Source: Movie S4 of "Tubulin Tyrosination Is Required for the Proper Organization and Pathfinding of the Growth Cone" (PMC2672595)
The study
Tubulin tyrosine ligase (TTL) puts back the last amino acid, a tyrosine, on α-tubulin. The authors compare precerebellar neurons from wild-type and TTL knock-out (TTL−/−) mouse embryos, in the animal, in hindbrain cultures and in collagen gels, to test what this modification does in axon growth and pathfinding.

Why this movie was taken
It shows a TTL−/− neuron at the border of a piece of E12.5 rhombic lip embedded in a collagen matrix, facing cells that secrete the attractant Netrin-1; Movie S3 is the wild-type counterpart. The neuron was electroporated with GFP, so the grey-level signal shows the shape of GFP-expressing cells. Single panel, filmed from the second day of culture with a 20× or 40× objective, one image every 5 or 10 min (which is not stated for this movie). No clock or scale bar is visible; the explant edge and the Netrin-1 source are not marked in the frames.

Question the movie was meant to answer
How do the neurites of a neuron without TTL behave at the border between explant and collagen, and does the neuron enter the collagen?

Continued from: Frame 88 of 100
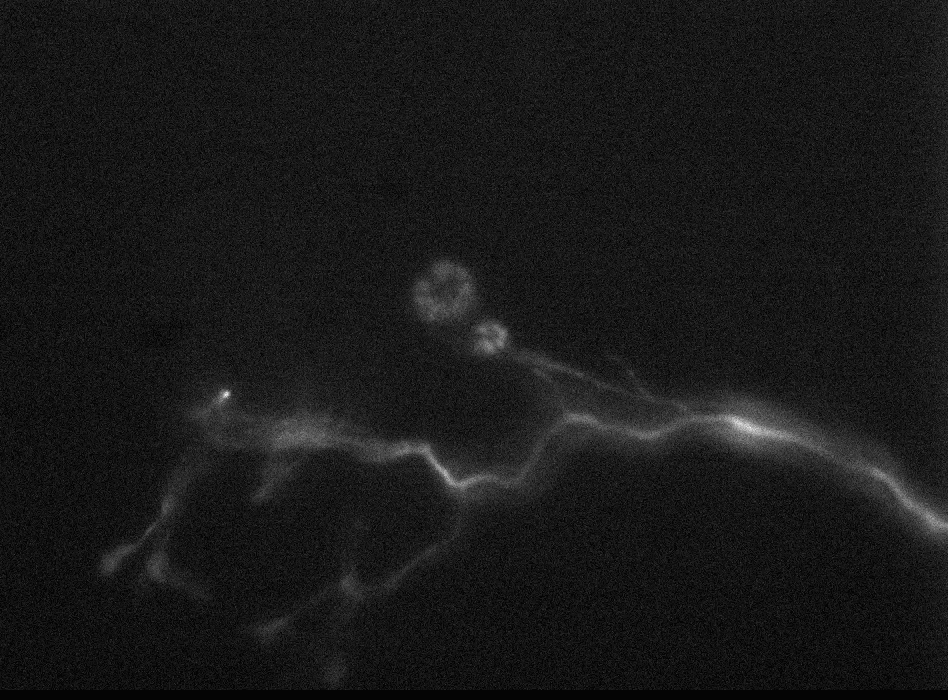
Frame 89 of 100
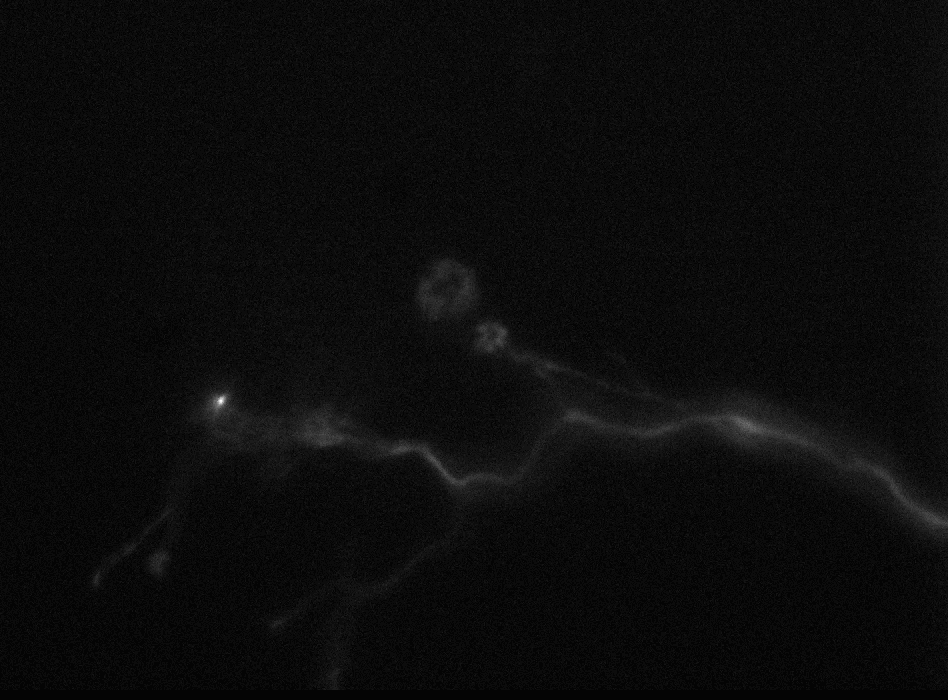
The neuron now sorts its newest tips unequally, extending some while withdrawing others. On the turned lead arm, the outer tip slims and creeps slightly farther, while its sister loses the hooked foot and rounds into a small club, as expected of a process whose adhesions have let go. On the lower branch, the process dropping from the junction becomes a more continuous strand reaching the edge of the field, as its forward neighbour thins and draws back slightly.

At the bend, the spike shortens into a compact, very bright knob, probably cytoplasm concentrated by retraction, although a sharper focus would also brighten it. That knob probably rescales the display, so the general dimming, including the twig on the shaft, is not evidence of pruning.

The bulb and ring persist with similar hollow outlines, which favours defocused, rounded remnants. Each fork still keeps more than one arm, and collagen entry remains unproven.

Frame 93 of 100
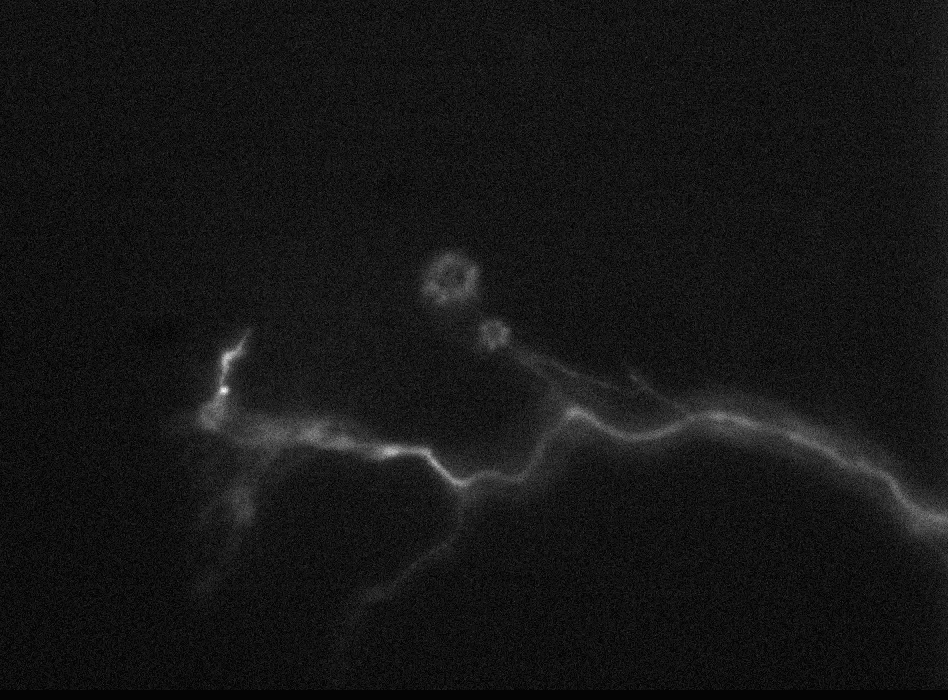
The neuron gives up the steeply turned arm it had just extended and replaces it with growth from two other sites. Both tips of the arm's fork fade and draw back, while a broad, blurred process sprouts from the lead behind the bend, lengthens alongside the failing arm and develops a local swelling. The lower branch also loses its forward fork, but its dropping process, though thin and faint, still runs to the edge of the field. Far behind the arbor, the long-lived shaft swelling disperses where it stands.

At the bend, the knob puts out thin twigs on the side opposite the lost arm. They form a kinked process that shortens, then re-extends thicker and brighter. I read this knob as a product of retraction, but it now looks like a primed growth site. Some of the final brightening is rescaling as the knob dims, but the new shape is real.

Growth on both sides of the lead could mean its tip is blocked at the explant border, though entry remains unproven. Without TTL, microtubules may reinvade new sites rather than hold one direction; GFP cannot show this.

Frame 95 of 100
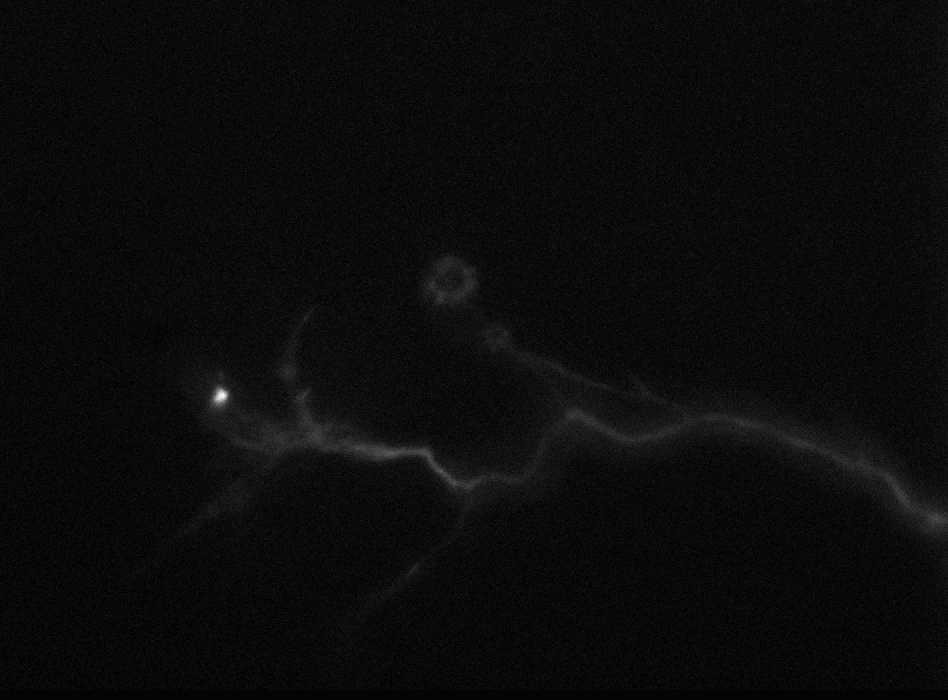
The neuron collapses the process it had just regrown at the bend and shifts growth to the lead shaft behind it. The kinked process first gathers into a bright, spiky head, then shortens into one compact knob near its old base. Actomyosin contraction and loss of adhesion probably drew its cytoplasm back. My "primed growth site" at frame 93 was therefore short-lived at best.

Behind the bend, the lead puts out a new process on the same side, which quickly lengthens into a curved, tapering thread with a swelling partway along and a short twig at its base. On the opposite side, a second, more outward-angled arm appears beside the earlier swollen one. The newcomer remains as the older arm disappears; the knob's brightness dims the display, but this selective loss is probably real.

Arms are thus replaced without net advance, consistent with microtubules failing to stabilise any one tip without TTL, though GFP cannot show this. Collagen entry remains unproven.

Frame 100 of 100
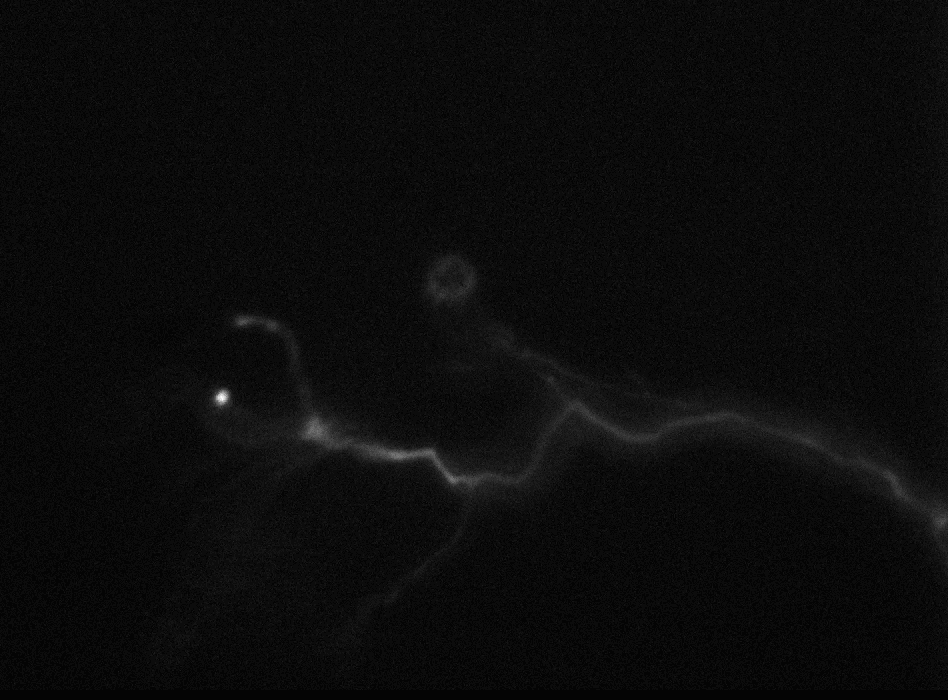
The neuron redirects its newest side process instead of settling it, while the lead tip beyond that branch point thins. The process first hooks back toward the shaft, shortens to a beaded stub, then quickly regrows and curls the opposite way, toward the front, before drawing back slightly. Its base condenses into a bright triangular node, probably pooled cytoplasm feeding this branch. Meanwhile the lead between node and knob narrows to a faint arc, and the knob rounds up without moving, as expected of a retracted tip.

On the opposite side, a new arm sprouts closer to the knob, beyond the one that survived at frame 95, so two stand there again; the arm lost by then does not return. The survivor shortens first. A thin, sharp thread then appears on the newcomer's side and draws back to a small bright tip. By the end only haze remains, from retraction or loss of focus. The small bulb finally blurs away, but the ring persists.

The movie thus ends with vigorous exploration and no sustained leader. Poor microtubule commitment without TTL would fit, but only comparison with wild type can show whether this is abnormal, and collagen entry was never demonstrated.

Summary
A growing axon feeds cytoplasm and membrane into growth cones, whose actin explores while microtubules stabilise a chosen path; TTL keeps α-tubulin tyrosinated, which in other work helps plus-end proteins such as CLIP-170 load (PMC3303835) and lets the kinesin-13 MCAK disassemble microtubules (PMC7147099). GFP shows only the resulting shape. With one image every 5 or 10 min, the 100 frames span about 8 or 16.5 h.

This TTL−/− neurite starts with a split tip (frame 1). Its leading branch grows, then withdraws as a rival takes over (frames 9–11). The rival advances in surges, with a bright swelling behind a dim, narrow-necked tip (frame 35), thickens, then collapses (38–45). The node behind it sprouts many branches (45–58), most of which retract. A strand bypassing them produces the largest advance (58–83), though a second GFP-positive axon remains possible. Its tip turns steeply and forks (83–89), then loses those arms while side processes come and go behind it (93–100). Elongation and pruning both work; what fails is a lasting leader.

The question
Partly answered. The behaviour is clear for this one arbor: its neurites split, surge, retract and are replaced from behind (frames 11, 45, 58, 70, 93, 100). The far front turns aside at frame 83 and makes no lasting advance afterwards, ending as a compact knob with a curled side process. That would fit a neurite that explores the border without crossing, but obstacles or focus changes could look similar. No sustained entry into collagen is demonstrated; nor can entry be excluded, because the explant edge is unmarked and some processes blur or leave the field.

The wild-type axon of Movie S3 behaves differently. Over 29 frames (4 h 41 min by its clock) it pulls back slightly near 1 h, then advances behind one compact growth cone with only short side spikes and no change of leader; its caption says it enters the collagen easily. The TTL−/− arbor has already changed leader by frame 11. The contrast fits poor commitment without TTL, but it is one neuron of each genotype, over different spans and perhaps scales. Netrin-1 itself can induce branching, as in E16 cortical axons (PMC5645936), so more neurons are needed to attribute it to TTL.

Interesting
1. The neurite restarts growth behind failed tips (frames 11, 45, 70, 95). Shaft sites may retain microtubules and membrane ready for branching. I am confident of the pattern, less of the cause. Imaging EB3 comets with an actin reporter in both genotypes would test whether microtubules enter these sites first.

2. Shaft swellings are not all alike. One near the arbor appears to shift toward the tip before the neck refills (frames 30–38), as a growth-cone-like wave would. Those farther back (frames 18–22, 36–44 and 73–91) brighten and fade nearly in place, the last even drifting slightly away from the tip, which argues for pooled cytoplasm. Waves in hippocampal neurons travel at 2–3 µm/min and need not add length (PMC5741660). Confidence is moderate for the stationary ones and low for the moving one. Faster imaging of sparsely labelled neurons, with photoactivated GFP in a swelling, would show whether material travels forward.

3. A hollow ring outlasts the branch that bore it (frames 58–100). It is there before the neck collapses at frame 72, keeps its size until about 88, then shrinks by about a quarter, and the bulb behind it has a similar beaded outline. Both are therefore probably rounded remnants out of focus, and an adherent remnant would suggest that retraction left a tip attached. Its persistence is clear; its identity is low confidence. Z-stacks with a membrane marker, and photobleaching to test continuity with the axon, would distinguish these.

